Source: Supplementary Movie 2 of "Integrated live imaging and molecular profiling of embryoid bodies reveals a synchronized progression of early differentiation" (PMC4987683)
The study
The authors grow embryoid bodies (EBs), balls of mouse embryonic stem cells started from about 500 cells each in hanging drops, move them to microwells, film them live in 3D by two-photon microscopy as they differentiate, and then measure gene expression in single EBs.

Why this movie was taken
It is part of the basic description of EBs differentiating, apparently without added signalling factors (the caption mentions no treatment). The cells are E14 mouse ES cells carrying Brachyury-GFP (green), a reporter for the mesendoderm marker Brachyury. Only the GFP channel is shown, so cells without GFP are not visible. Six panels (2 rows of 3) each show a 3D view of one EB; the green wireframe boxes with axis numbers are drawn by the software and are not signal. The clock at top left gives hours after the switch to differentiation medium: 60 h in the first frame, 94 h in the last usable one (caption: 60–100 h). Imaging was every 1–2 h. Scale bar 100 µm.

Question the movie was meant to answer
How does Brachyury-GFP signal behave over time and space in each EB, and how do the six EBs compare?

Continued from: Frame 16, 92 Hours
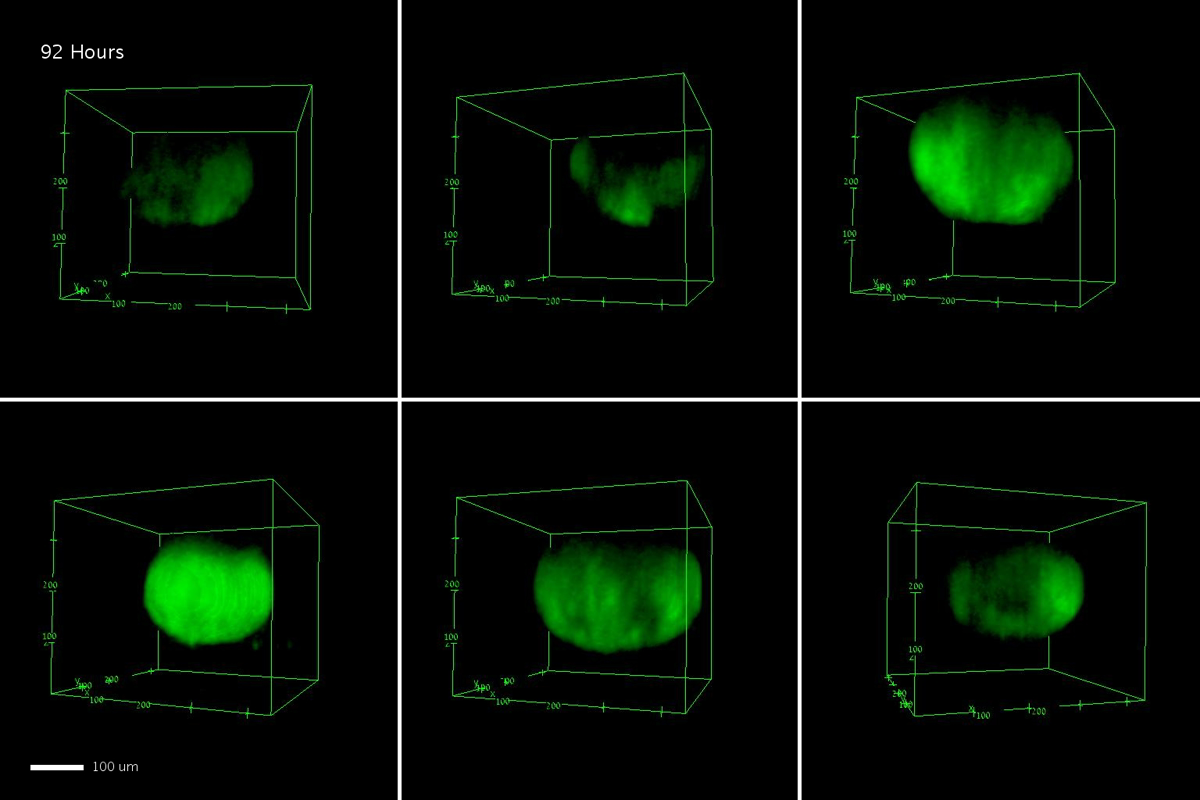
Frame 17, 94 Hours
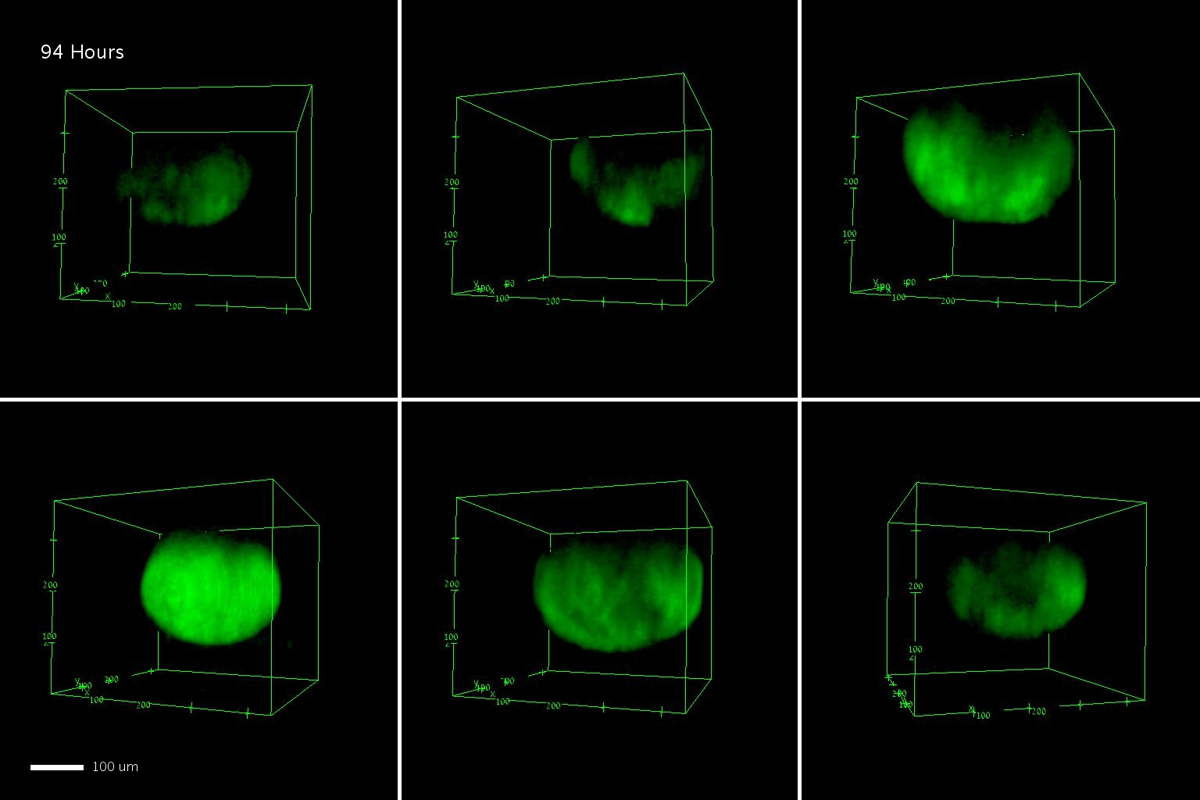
The third EB now loses detectable Brachyury-GFP from its upper middle, leaving a cup about 320 µm wide whose lower flanks stay bright, and its total dips for the first time, by about a tenth. Cells there could be leaving the Brachyury state, or a cavity could be opening, but GFP rarely decays so completely in two hours. The second EB formed a similar gap on the same side, and the fifth and sixth keep a dim upper middle above brighter lower rims. Independent EBs are unlikely to share one orientation, so light loss through the thickest tissue probably contributes, and my earlier readings of the notches as shutdown or cavities need that caution.

The first EB's domain shrinks a little, though its total hardly changes. The fourth stays strongest, still brightening and enlarging by about a tenth. The fifth is level and the sixth dips slightly, so the late EBs may be nearing a plateau. The second EB's picture is identical to that at 92 h, so it gives no new information. Thus all six EBs activate Brachyury broadly, but differ in onset, strength and decline; the leaders have lost over half their peak signal while the fourth still climbs, so no common endpoint is reached by 94 h.

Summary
Mouse ES cells in each embryoid body (EB) leave pluripotency and enter a mesendoderm-like state, apparently without added signalling factors. From other work, Wnt and Nodal can drive this step, but neither is visible here. At 60 h almost no cells report Brachyury. The first EB shows scattered cells from 62 h and a cup of many foci along its lower side by 71 h; the second follows at 71–73 h, the third and fourth at 75–77 h, and the fifth and sixth at 81–83 h. Signal then fills each EB within hours. In the first it climbs from the lower side, roughly 10 µm per hour; in the later EBs broad regions light within about two hours. This outpaces division, so cells already in place probably crossed detection as GFP accumulated.

The EBs then diverge. The first peaks at 83 h and the second at 85 h; both lose over half their signal by 92–94 h, probably as cells shut the gene off while GFP decays or dilutes. The fourth becomes brightest and still rises at 94 h. The third rises until 92 h, then shows an upper gap. The fifth and sixth rise until 92 h, then level off at moderate signal.

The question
The movie answers it largely for time and partly for space. Brachyury-GFP goes from nearly absent to broad in all six EBs, with onset staggered by about 12 h. Early signal appears at many sites, often weighted to the lower side, then fills most of the visible volume; no lasting pole is convincing. A full rise and fall is seen only in the first two; another EB in this study's Movie 1 also rises, peaks near 90 h and falls. Light loss with depth, rotation and unseen GFP-negative cells limit spatial claims.

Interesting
1. Onset does not follow apparent size: the fifth EB, among the widest, and the smaller sixth are both late. Ligand build-up or exit from pluripotency may set timing. In another Brachyury-GFP EB culture, lower seeding density gave an earlier peak, perhaps through less secreted inhibitor (PMC5992531). This study's Movie 3 shows an EB treated with the Wnt-pathway activator CHIR from 24 h already bright by 45 h, when its untreated partner is dark until about 72 h, so Wnt input can advance onset. Low confidence for size, since GFP outlines only expressing cells. Test: add a constitutive nuclear marker and Wnt and Nodal reporters, and vary starting cell number.

2. Early onset does not predict strong or lasting expression: the first two EBs fade while the later-filling fourth becomes brightest. Pulse strength and length may be controlled separately from onset. Moderate confidence in the pattern, low in the cause with six EBs. Test: track more EBs with a destabilised reporter, then measure Brachyury and later mesoderm and endoderm genes in single EBs.

3. Signal tends to appear first on the lower side, and late gaps or dim regions lie in the upper middle of several EBs. Shared orientation suggests light loss or contact with the well, but cavities or cells leaving the Brachyury state could contribute. Low confidence. Test: image from opposite sides, or clear and section EBs and stain for Brachyury, nuclei and cavity markers.

